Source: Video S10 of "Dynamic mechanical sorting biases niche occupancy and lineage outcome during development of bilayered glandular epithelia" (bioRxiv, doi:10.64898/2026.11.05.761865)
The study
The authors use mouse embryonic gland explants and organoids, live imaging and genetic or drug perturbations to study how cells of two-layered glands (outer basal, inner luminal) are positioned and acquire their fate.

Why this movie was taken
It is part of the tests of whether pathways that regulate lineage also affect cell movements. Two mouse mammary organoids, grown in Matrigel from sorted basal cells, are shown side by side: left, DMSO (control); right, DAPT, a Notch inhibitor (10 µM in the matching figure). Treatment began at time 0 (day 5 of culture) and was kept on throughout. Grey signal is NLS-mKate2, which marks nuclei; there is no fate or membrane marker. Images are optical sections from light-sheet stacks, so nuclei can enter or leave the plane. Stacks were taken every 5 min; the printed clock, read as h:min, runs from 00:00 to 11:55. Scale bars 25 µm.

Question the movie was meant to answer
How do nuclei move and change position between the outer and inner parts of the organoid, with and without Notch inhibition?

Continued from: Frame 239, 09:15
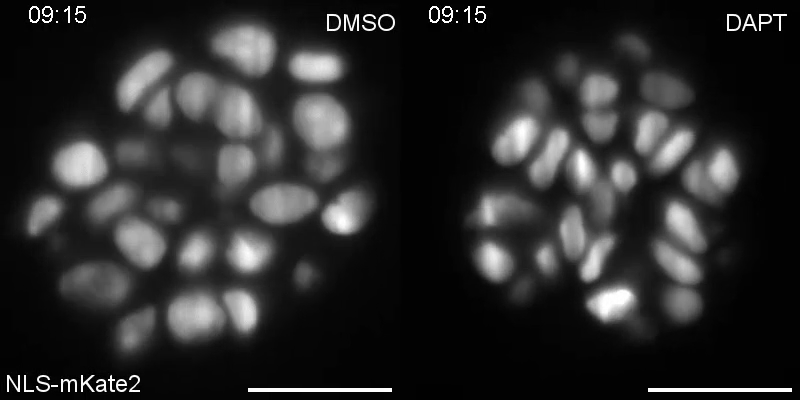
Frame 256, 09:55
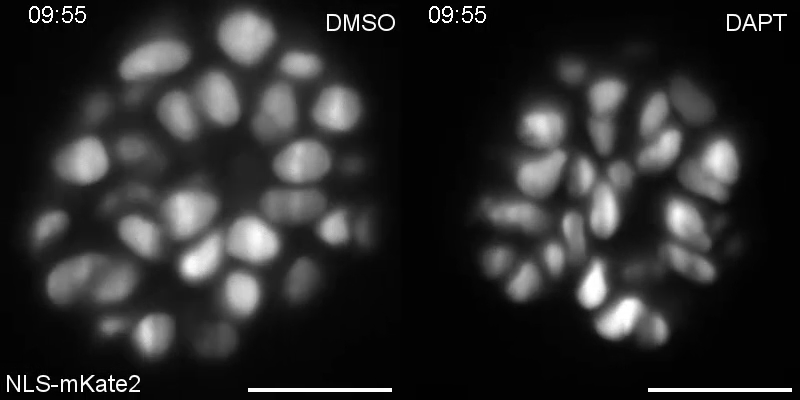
Control nuclei now reach the interior without dividing, while rim cells enter mitosis outside them. A left-central nucleus travels roughly 12 µm toward the centre from 09:20, staying compact, so this is probably radial movement of a non-mitotic cell. The central nucleus dims after 09:40 and disappears, probably leaving the plane; the dark space left is not evidence of a lumen.

At the right rim, a bright nucleus disperses by 09:30 and is replaced by a thin outer body, perhaps a daughter. The brighter nucleus inside it was already visible during the diffuse phase, so it is probably a neighbour. A lower-rim disc appears by 09:30, and a faint nucleus may be re-forming there by 09:55. The mottled lower-left nucleus resolves into two without a clear disc, favouring overlap over the mitosis I suggested.

Under DAPT, no mitosis is clear, but a lower-interior nucleus shifts about 5 µm rimward and two upper-left neighbours change from inner–outer to side-by-side. Radial mobility therefore persists without evident division.

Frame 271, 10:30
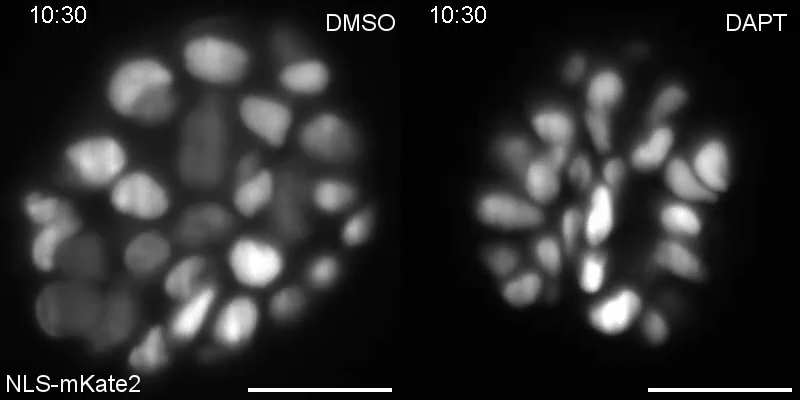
Control cells enter a burst of at least four probable mitoses, both inside and at the rim. An upper interior nucleus swells, then releases mKate2 into a wide cell by 10:05; that cell stays diffuse but is narrow and elongated by 10:30, perhaps preparing to split. A right-interior nucleus follows by 10:15, and a nucleus brightening nearer the rim by 10:30 may be a daughter. At the lower left, the inner cell of the adjoining pair disperses by 10:15 and the outer by 10:20. My overlap reading explained the pair, but both cells were probably approaching mitosis. A rim nucleus curves around them, as expected from rounding pressure.

A dim nucleus enters the dark centre from 10:00, which argues against this space being an established lumen.

Under DAPT, no mitosis is clear. The smooth, dim upper-right nucleus fades without visible daughters, probably leaving the plane, while its elongated neighbour shifts about 3 µm outward. Most others barely move around a dark central space, which remains unproven as a lumen.

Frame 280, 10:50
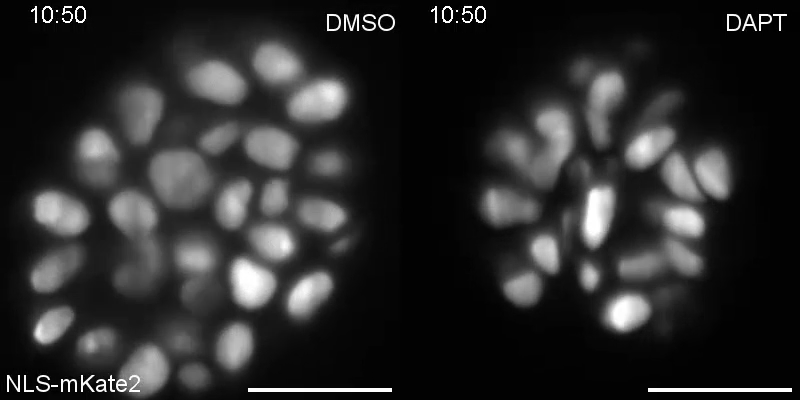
The burst of control mitoses now resolves into daughters, and division axis probably influences where they land. The upper interior cell pinches into inner and outer lobes by 10:35. Its outer daughter re-forms a slender nucleus; the inner one is obscured from 10:45 by a large round nucleus, too big to be a new daughter and probably arriving from depth. The right-interior cell gives two nuclei about 8 µm apart, both still interior, so the rimward nucleus I suggested as a daughter was a neighbour. At the lower left, the two abutting cells form three visible lobes by 10:30: two re-form nuclei at the rim by 10:40, while a third, just inside the rim, gives a small nucleus that fades. The outer cell may therefore have divided obliquely, but which lobes are sisters cannot be settled. The curved rim nucleus becomes oval as these cells shrink, supporting temporary mitotic squeezing. Many nuclei drift about 4 µm together, so that shift is not radial migration.

Under DAPT, no mitosis is clear. An elongated nucleus brightens inside the lower-right rim without a preceding diffuse phase, favouring arrival from depth and narrowing the dark interior.

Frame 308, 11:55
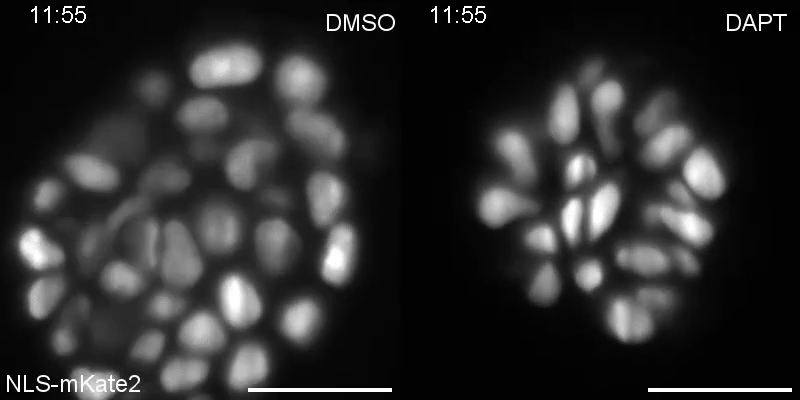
Control cells end the recording as they spent much of it, dividing and trading places. Two top-rim nuclei move about 10 µm in opposite directions; they stack outer over inner at 11:20, then separate, so one slips inside the other without dispersing, which simple rotation cannot explain. Two left-interior cells release mKate2 into abutting discs, the lower by 11:35 and the upper by 11:40. Thin bars then appear at the upper disc's site and are probably its daughters, while the lower cell stays diffuse. An upper-left rim cell disperses by 11:45. The large round interior nucleus narrows and probably descends about 12 µm through the core, some 3 µm of it shared with the drift of the whole organoid, whose lower edge is leaving view.

Under DAPT, no mitosis is clear and most rim nuclei shift only 1–3 µm. A slender nucleus brightens beside the central one without a diffuse phase, favouring a change of depth over division, and small nuclei above and below extend this central cluster. Over this last hour, with shared drift removed, nuclei step about 0.9 µm per 5 min in the control and 0.4 µm under DAPT. This DAPT organoid showed fewer divisions and less movement, but it was differently arranged before treatment, so the pair cannot prove that Notch controls motility.

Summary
Sorted basal cells build a solid, multilayered cluster whose cells proliferate and exchange positions. NLS-mKate2 reports nuclei, and its dispersal marks mitosis, when the envelope opens and the cell rounds up. Control cells divided inside and at the rim in two long episodes: from 00:35 to about 06:30, with mainly rim divisions from 03:50 to 05:00, and again from 09:30 to the end. No clear mitosis crossed this section in between. Division axis probably influenced where daughters landed, while rounding cells deformed their neighbours. Between divisions, nuclei swapped places (07:20); the rim slid clockwise (07:20–07:50), then rim and core turned anticlockwise (07:50–08:15), unevenly until 08:45; nuclei then moved independently and inward without dispersing (09:15–09:55). The control section grew from about 2300 to 2760 µm², although part of it drifted out of view.

The DAPT organoid, already ringed around a sparse interior at 00:00, showed about four clear mitoses, all before 03:25. Its nuclei mostly moved a few micrometres, yet nuclei covered about 18% of its inner zone at first and 59% by 08:45, mostly by brightening in place without traced paths from the rim. Its section shrank from about 2070 to 1520 µm². Change of depth could explain part of both. Early central fragments suggest some death, but later bodies proved ambiguous.

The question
The movie answers this partly. In the control, nuclei can move inward without mitotic dispersal: about 8 µm by 09:15, about 12 µm at 09:20–09:55, and one rim nucleus slipping inside another at about 11:20. Outward movement is less certain, because the candidate at 06:20–06:25 jumps 7 µm between two stacks and may be two nuclei. Interior divisions mostly leave daughters inside (03:25–03:40), while rim divisions often keep one outside (04:15, 04:45, 05:00); oblique ones may split them (04:40, 10:35). Under DAPT, radial shifts persist but are smaller, such as about 5 µm rimward by 09:55. Its typical nuclear step per 5 min, with shared drift removed, fell from about 0.6 µm in the first hour to 0.4 µm in the last, while the control stayed near 0.9 µm. Small size alone does not explain this: a smaller DMSO organoid in the study's Video S11 moved almost as fast as this control. DAPT therefore does not abolish mobility, and slower movement fits an effect of the drug. One treated organoid, slower and differently arranged from the start and seen in single sections, cannot establish it.

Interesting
1. Control mitoses cluster: two abutting cells round up together at 03:15, at least four follow around 10:30, and none is clear from about 06:35 to 09:25. Neighbours may share a growth or mechanical cue, or be sisters still in step; the study describes near-synchronous division waves at an earlier stage. Clustering is moderately certain, its cause unknown. A FUCCI reporter, full-volume lineage tracking and comparison with randomised division times would test this.

2. The control rim reverses from clockwise to anticlockwise sliding near 07:50, then loses coordination by 09:15. Cells may switch between collective crawling and local exchange. The reversal is fairly clear; active rotation is less so, because the turning is uneven and tilting could contribute. Tracking in three dimensions with matrix beads, then inhibiting Rac or integrins, would separate these.

3. As the DAPT interior fills and its section shrinks, several nuclei taper toward the centre. Cells might be wedge-shaped around a shared apical point, or the organoid might be compacting or sinking through the plane. The filling is clear, its cause is not: few nuclei, one plane. Membrane, ZO-1 and basal or luminal markers, with volume measurements and replicate DMSO organoids, would test this.

